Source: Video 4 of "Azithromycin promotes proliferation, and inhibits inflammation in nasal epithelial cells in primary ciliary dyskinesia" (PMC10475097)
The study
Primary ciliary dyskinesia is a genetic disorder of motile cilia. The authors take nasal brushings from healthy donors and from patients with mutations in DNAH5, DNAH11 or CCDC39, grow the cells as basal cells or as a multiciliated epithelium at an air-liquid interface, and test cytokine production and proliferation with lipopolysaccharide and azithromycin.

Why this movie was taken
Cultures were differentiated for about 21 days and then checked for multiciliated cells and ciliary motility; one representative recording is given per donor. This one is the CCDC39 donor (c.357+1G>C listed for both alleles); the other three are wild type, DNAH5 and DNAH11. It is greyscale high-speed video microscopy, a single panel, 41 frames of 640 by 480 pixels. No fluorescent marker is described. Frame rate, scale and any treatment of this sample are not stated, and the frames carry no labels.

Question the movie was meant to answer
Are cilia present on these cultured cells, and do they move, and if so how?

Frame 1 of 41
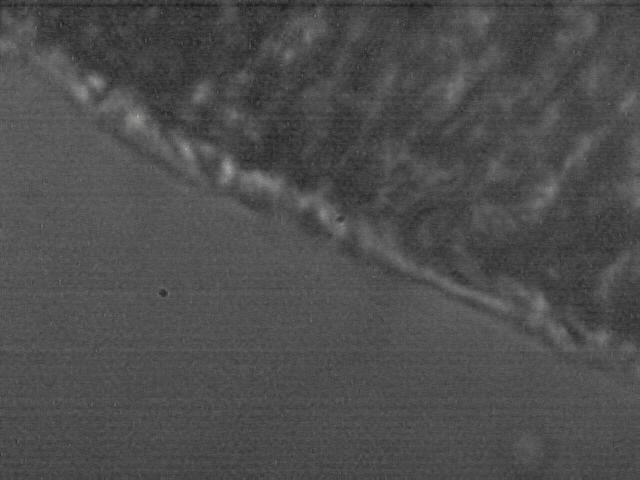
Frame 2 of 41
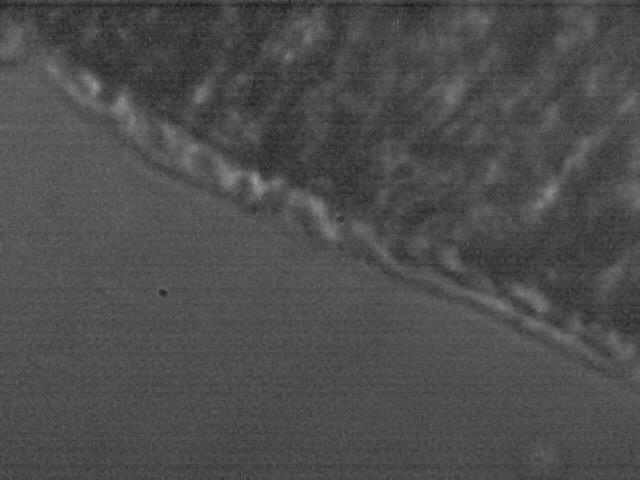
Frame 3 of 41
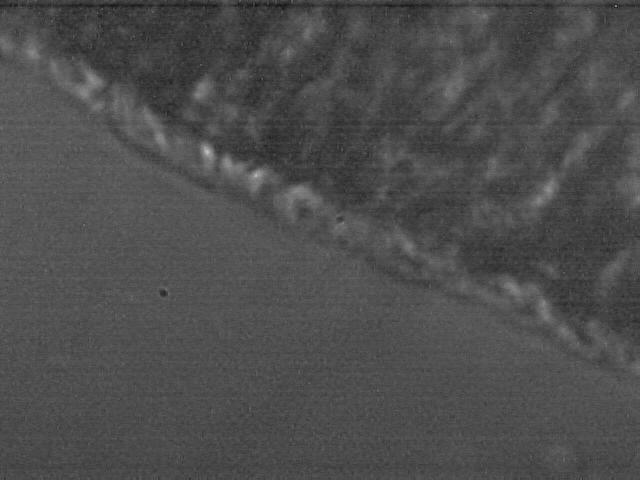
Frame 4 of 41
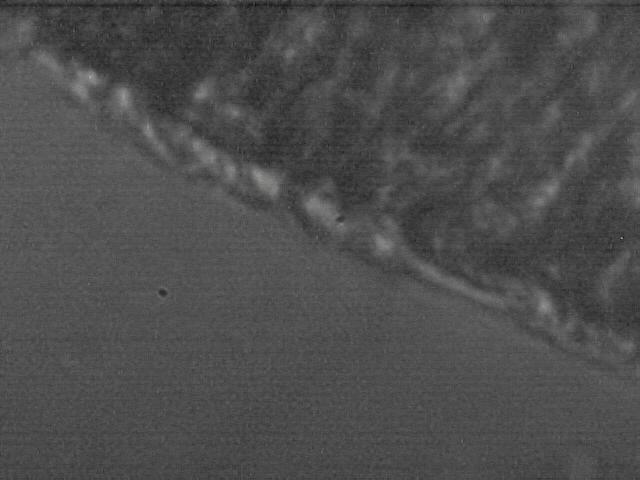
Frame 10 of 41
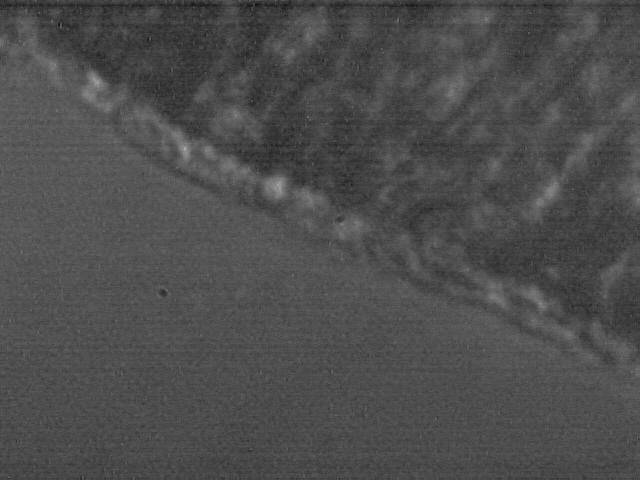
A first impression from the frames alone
Widespread, unflagging ciliary movement despite a CCDC39 splice-donor variant on both listed alleles. Seen: the bright tufts of the fringe are redrawn in nearly every frame over many cell widths, while deeper tissue streaks stay put. The fringe keeps its depth, and no stretch becomes permanently still. Known: loss of the CCDC39/CCDC40 ruler usually leaves cilia immotile or stiff with small amplitude, with outer arms retained. Some residual motion is therefore expected, but a whole active border is more than I would predict. Inference: outer dynein arms work without the ruler, some transcript is still spliced correctly, or an unusually active field was recorded. My earlier comparison found the healthy recording changing less per frame than this one. With the frame intervals unknown, that could be a sampling effect, so it cannot be read as stronger beating.

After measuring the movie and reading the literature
CCDC39 cilia move everywhere; "healthy" cilia barely move
In the one clip labelled as a CCDC39 patient, cilia move along the whole visible tissue edge, which that defect can allow, but the one clip labelled healthy is almost still, so mixed-up files or a poor control must be ruled out before any meaning is drawn.

What would settle this is missing: no frame rates, no donor check, no resolved waveform, no transcript or protein data, and one field per donor. The following is what one clip each can show.

Cilia along the visible border of the CCDC39-labelled epithelium are moving: 31 of 31 border bins exceed the busiest tissue bin. Seven percent of positions, and about 2% of short windowed bins, cannot be told from tissue. Tissue shifts by only half a pixel and no frames repeat. The fringe picture is largely redrawn from one frame to the next (correlation 0.37, tissue 0.90). The observation stands for this field.

What kind of movement it is cannot be read. Change is already complete after one frame, local spectra share no frequency, and no wave direction is preferred. A healthy sweep and a small stiff flicker would look alike. One particle streams roughly along the border, but fluid also drifts in the DNAH5 clip, so this proves no ciliary transport.

Movement with a CCDC39 defect is not itself surprising. The nearest paper that I opened describes stiff, rapid, flickery beating in such patients, and the supplement's legend already says ciliary beating. Against easy acceptance, many PCD samples become static in air-liquid culture.

The healthy comparison is the problem. With duplicates removed and tissue aligned, the WT fringe is nearly frozen: 7 of 7 segments at 0.99 or above, with DNAH5 and DNAH11 between. Contrast, noise, blur and scale do not explain the gap. Diffusing particles suggest roughly 10-150 ms per WT frame, on an assumed scale, so normal beating should show. That is inference, and the CCDC39 clip has no such clock. Two measurements cut against a dramatic reading. WT fringe does vary more than tissue, in 14 of 14 bins, though slowly. And fringe displacement relative to tissue is the same in CCDC39, DNAH5 and DNAH11, 3.3-fold, with WT 2.1-fold, although low contrast makes the CCDC39 ratio unreliable.

Either the WT field is poor and the CCDC39 clip shows known residual motility (about 45%), or the clips were exchanged or mislabelled (about 35%). The text, figures viewed and supplement text do not decide it. Leaky splicing has no support of its own.

So the movement is ordinary for this defect, beside an unreliable control. The original camera files with frame rates and donor identifiers come first, then both cultures at 200 frames per second or more. Until then the clip is not evidence that this variant spares motility.

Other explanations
1) WT and CCDC39 clips exchanged or otherwise mislabelled, about 35%, from n = 1 clip each and with no direct evidence of a labelling error. For: WT is the stillest of four, CCDC39 the most changing. Matching WT to CCDC39 contrast and noise still gives 0.98; blurring or halving the CCDC39 clip gives 0.40 and 0.37. WT particles (n = 41) spread linearly, 0.88, 1.85, 3.87 px2 at lags 1, 2, 4; with 0.15-0.3 um/px assumed from a fringe of about 21 px taken as 6-7 um, and 6-10 px particles assumed, that is about 11-146 ms per frame, 0.3-4 s in all, long enough to show beating. Against: scale and particle size are not known (measured dark cores are mostly 14-24 px and the measurement saturates at 24 px, which would lengthen the interval); there is no such clock for the CCDC39 clip, so the two rates are not matched; effective fringe displacement relative to tissue is 3.3x in CCDC39, the same as DNAH5 3.3x and DNAH11 3.3x, and only WT is lower, 2.1x, so on this measure CCDC39 is not exceptional (its low-contrast tissue inflates the denominator). 2) CCDC39 correctly labelled, WT field dead, cold or poor: the companion that the best explanation needs; untestable here. Slowed playback of WT is less likely, since the particle clock argues against very short intervals. 3) Unusually active CCDC39 field, about 10%, can coexist with the others. 4) Leaky splicing or wrong/partial genotype, about 6%; no supporting data. 5) Noise, shake, focus or codec artefact, under 2%.

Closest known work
Nearest: PMC11274998 (opened), 51 individuals with CCDC39/CCDC40 variants, including splice variants; stiff, rapid, flickery, reduced-amplitude beating. Same: persistent motion with a CCDC39 defect. Differs: other variants in the passages read, waveform resolved, protein loss shown. PMC3934921 (opened): 21 of 54 PCD samples became static or near static after ALI culture, including microtubular-disorganisation cases; one hyperfrequent vibrating subject stayed so. No genotype match in the passages read. PMC3555958 (opened): CCDC39/CCDC40 cohort; abstract gives no motility values. PMC9981940 (opened): mainly sperm. PMC9251071, PMC10252476, PMC7700393: seen in searches, not opened. Left as new: only the breadth of movement in one field of this donor, and the unexplained stillness of the WT clip; no new biology established.

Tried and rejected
Beat frequency: some local peaks beat a temporal shuffle but share no frequency and are undersampled. Travelling waves: ratio 1.1. Drift or jitter as the cause: rejected by registration. Particle as proof of cilia-driven flow: dropped, since it is one particle and DNAH5 fluid also drifts, median 10.9 px over its clip. First-pass tracking lost the particle mid-track and was redone with gating. Raw WT variation: mostly stage shake, removed by registration, and exact frame pairs were removed first. Contrast, noise, blur and scale as the cause of the WT-CCDC39 gap: rejected. Slowed playback of WT, allowed in my first draft: now disfavoured by the particle clock.

